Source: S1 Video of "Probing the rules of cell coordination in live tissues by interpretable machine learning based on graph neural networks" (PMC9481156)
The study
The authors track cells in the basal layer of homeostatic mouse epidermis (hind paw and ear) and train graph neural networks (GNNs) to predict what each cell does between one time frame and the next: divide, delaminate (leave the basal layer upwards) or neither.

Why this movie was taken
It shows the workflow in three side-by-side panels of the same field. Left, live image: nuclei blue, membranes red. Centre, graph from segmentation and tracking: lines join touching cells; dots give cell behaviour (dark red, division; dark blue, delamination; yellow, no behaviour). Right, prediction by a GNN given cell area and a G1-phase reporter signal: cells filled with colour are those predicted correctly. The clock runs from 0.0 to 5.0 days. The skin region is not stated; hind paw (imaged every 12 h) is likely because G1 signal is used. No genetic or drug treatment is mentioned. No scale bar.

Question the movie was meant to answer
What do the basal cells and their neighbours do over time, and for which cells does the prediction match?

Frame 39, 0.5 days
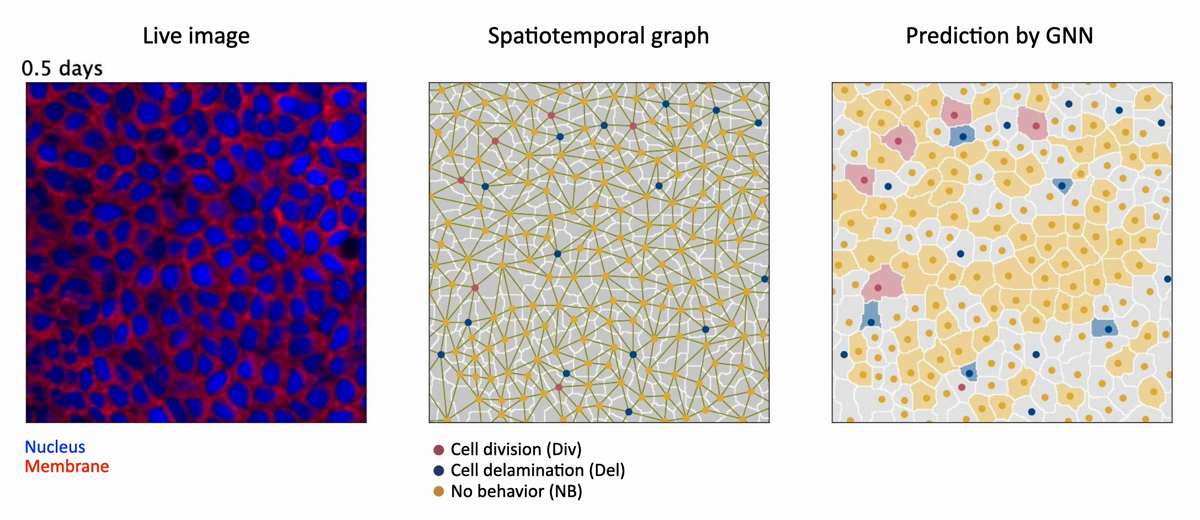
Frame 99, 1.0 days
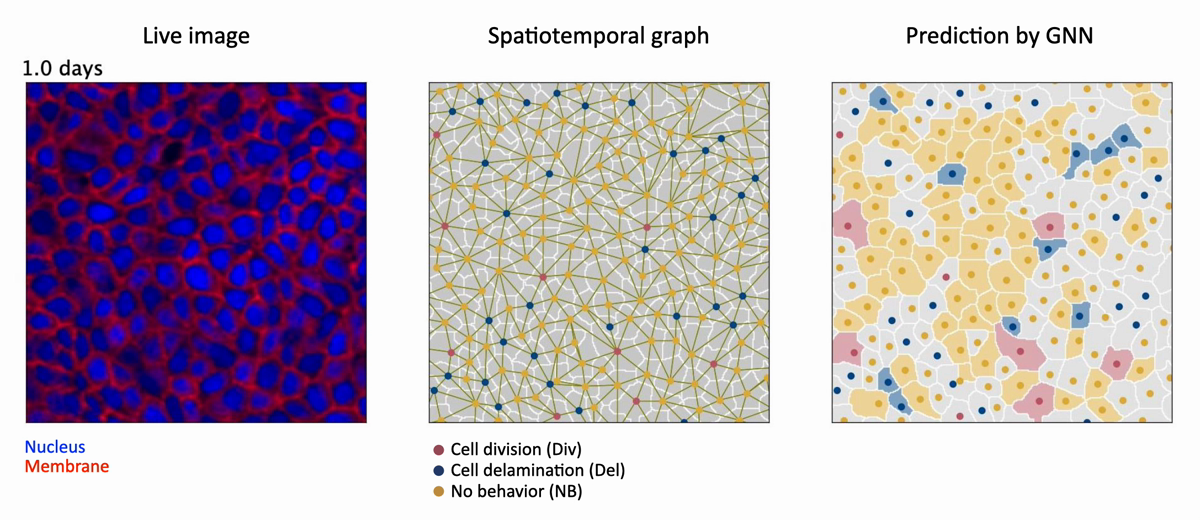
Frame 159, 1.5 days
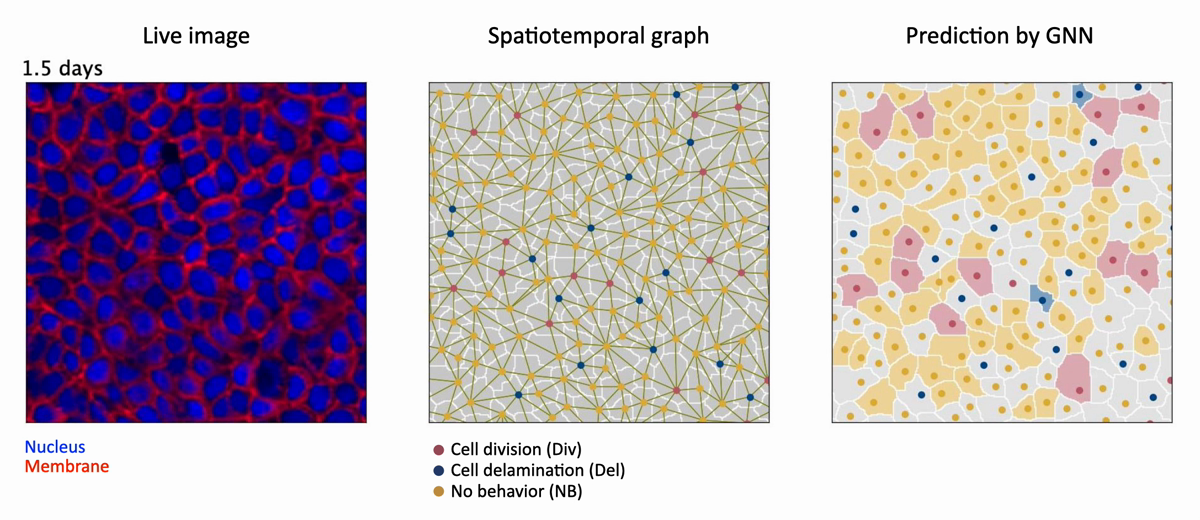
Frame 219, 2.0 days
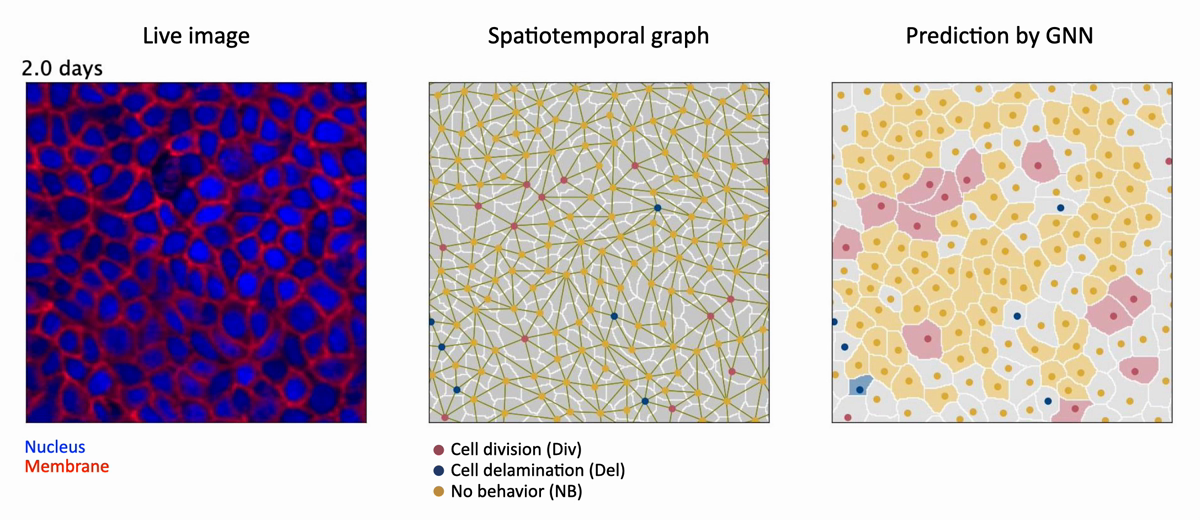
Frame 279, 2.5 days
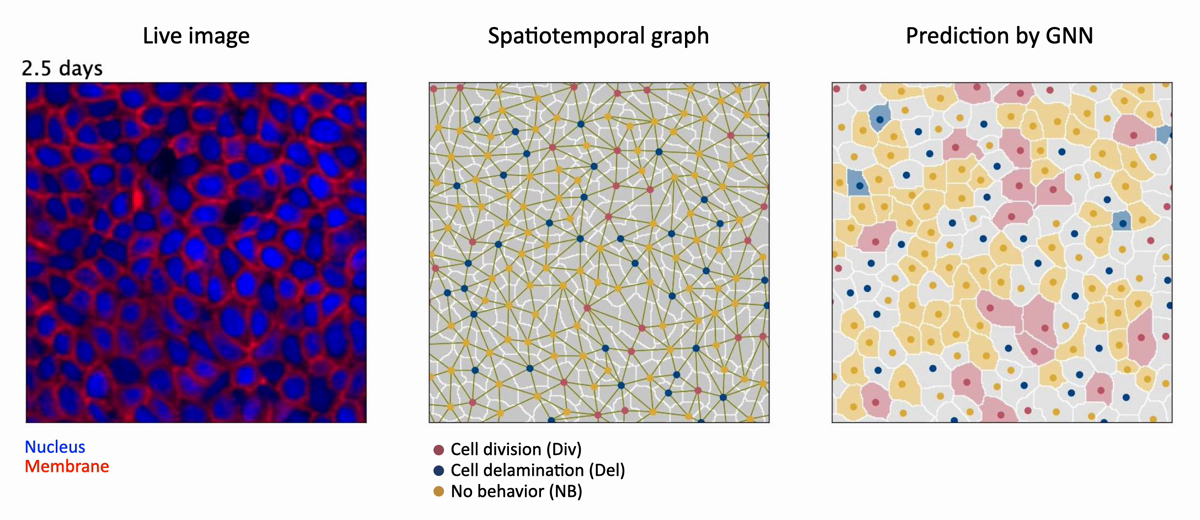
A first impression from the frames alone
Division calls alternate between half-day and whole-day intervals, with the largest swing late in the movie. Seen: division calls by interval start are about 11, 6, 9, 15, 14, 25, 13, 43, 4, 15 and 3 from 0.0 to 5.0 days. From 1.5 days each half-day interval exceeds the whole-day interval on either side. The contrast is almost absent at 1.5/2.0 and very large at 3.5/4.0. Established: S phase and mitosis are gated by time of day in mouse epidermis. Inference: a circadian gate could produce the alternation. The late increase would need something more, such as shared cell-cycle phase after the exits, recovery from low density, or synchrony caused by repeated anaesthesia and imaging. Depletion of ready cells after each wave could also alternate. The first day does not fit and only one field is shown.

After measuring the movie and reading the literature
Skin stem cells divide in one large burst
In the one filmed patch of mouse paw skin, 43 of 156 basal cells were marked as dividing in a single half-day and only 4 of 182 in the next, but the swings do not follow a demonstrable day-night rhythm.

Two tests the finding needs could not be run: the same counts in the mouse's second paw field, and sorting by real clock time. Everything below is one field and 11 intervals.

Basal cells of paw epidermis must replace those that leave upwards. Do they divide on a half-day/whole-day beat, as a circadian gate might produce?

The counts are right in all 11 intervals, and they describe real change: divisions minus exits predict the change in cell number (r = 0.967), with +26 at the burst. Daughters are smaller than mothers. A nucleus count in the live channel agrees at one filter scale (+19 at the burst) and poorly at another (+2).

The beat is not established. Half-day against whole-day intervals gives p = 0.067, and turning points are as frequent in shuffled series. The first seven intervals show nothing, and removing the 3.5-day peak leaves p = 0.19.

The burst stands: 43 of 156 cells are marked as dividing at 3.5 days and 4 of 182 at 4.0. It fills all four quadrants. Mothers of known birth (25 of 43) are 0.5 to 3 days old, so no single birth cohort. Size does not explain it: among large cells 10/44, then 25/48, then 1/27 divide.

Exits give the best partial explanation. They also come in pulses, and exit rate predicts division rate one day later (Spearman 0.79; p = 0.044 corrected for four lags). Dividing cells lie closer to day-old exit sites than chance, even with size controlled. This is the paper's own rule (Fig 3; Fig J). But without the burst the local effect is not significant, and it fades at wider radius. The authors' simulation of that rule also shows only modest fluctuation (Fig Q). So the pulses themselves are not explained, and causation is inferred.

Circadian variation in epidermal S and M phase is known, 3- to 4-fold for S phase. Here it would have to be absent early and about 12-fold late. Pooled paw lifetimes show no 24-hour comb, a weak test. Depletion after the wave and unequal session spacing remain possible.

The paper averages over time and gives totals (Fig L). In the figures I opened (1-3; C, H-L, O-Q) there is no paw division count by time. Mesa 2018, source of the tracks, could not be opened and may contain it.

Deciding test: divisions per frame in the second field. A tissue-wide signal predicts peaks in the same sessions; local compensation predicts peaks that follow that field's own exits.

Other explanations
1) Circadian gate: about 0.25 as a contributor, 0.1 as sole cause. For: epidermal S phase varies 3-4-fold by time of day and M phase follows about 6 h later (PMC10128966); late half-day excess; residual parity. Against: no effect in the first seven intervals; 43/156 against 4/182 is about 12-fold; the pooled paw lifetime histogram shows no 24 h comb (about 34, 37, 41, 41, 37 cells at 2.0-4.0 d, read off Fig H). That test has low power. Deciding test, sorting by clock time, cannot be run.
2) Shared birth cohort: about 0.05. Against: 25 of 43 burst mothers with linked birth had ages 0.5, 1, 1.5, 2, 2.5, 3 d in numbers 1, 4, 6, 4, 4, 6; the other 18 have no birth seen. Linking is mine and unvalidated.
3) Cell size alone: about 0.1. For: area strongly predicts division (also Fig C). Against: 25/48 v 1/27 large cells; frame adds 43 log-likelihood units over area.
4) Depletion of ready cells: about 0.3 as reason for the 4.0 d trough. For: large cells fall from 48 to 27. Against as full account: 1 of 27 remaining divides, while 9 of 40 do at 4.5 d. Readiness was not measured: the G1 signal is not shown in the movie.
5) Unequal session spacing under rounded labels: about 0.2 as contributor. No-behaviour cells move 3.2-4.4 px in half-day intervals, 2.6-4.0 in whole-day, but events also move cells. Not testable; 12-fold is too much for spacing alone.
6) Tracking or focal-plane error: about 0.1 for the burst. Against: cell balance, one nucleus count, daughter size. For: the second nucleus scale rises by only 2.
7) Anaesthesia entrainment: not testable. Six hours of isoflurane shifts the mouse clock, 10-min controls minimally (PMC7930986).

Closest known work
Nearest opened: PMC9481156 (source). Same cells; reports exit-induced division with a delay. Left as new: the unaveraged swing, 43/156 then 4/182, and its presence among equally large cells.
PMC10128966 (passages opened): review; 3-4-fold S-phase rhythm and later M-phase rhythm in mouse epidermis. Same: division timing can be tissue-wide. Differs: population measures, no tracked burst.
PMC7930986 (passages opened): isoflurane and the mouse clock; no epidermis.
PMC5033459 (passages opened): live imaging of paw divisions, orientation; no match for time of day.
PMC10140546 (passages opened): tissue-wide calcium coordination in the basal layer; no division rhythm found.
PMC6214709 (Mesa et al. 2018, origin of the tracks): not in the open collection. It may plot events by time; this limits any claim of novelty. PMC3406811: not open.

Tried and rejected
Unseeded ridge watershed merged yellow cells; replaced by dot-seeded watershed. Two-daughter recovery failed its placebo (39-41 of 43 random v 41 real) and was dropped; total match cost separated only modestly (1882 v 2244-2319). Parity rhythm in exits: p = 0.38. Exits to divisions at lags 0, 0.5 and 1.5 d: p = 0.42, 0.78, 0.19; local lags 0.5 and 1.5 d: p = 0.39, 0.56. Local lag 1.0 d without the burst: p = 0.07-0.33 by radius. Spatial patch as source of burst: quadrants do not differ (p = 0.69). Single birth cohort: not supported by ages. Literature searches gave no open direct test.

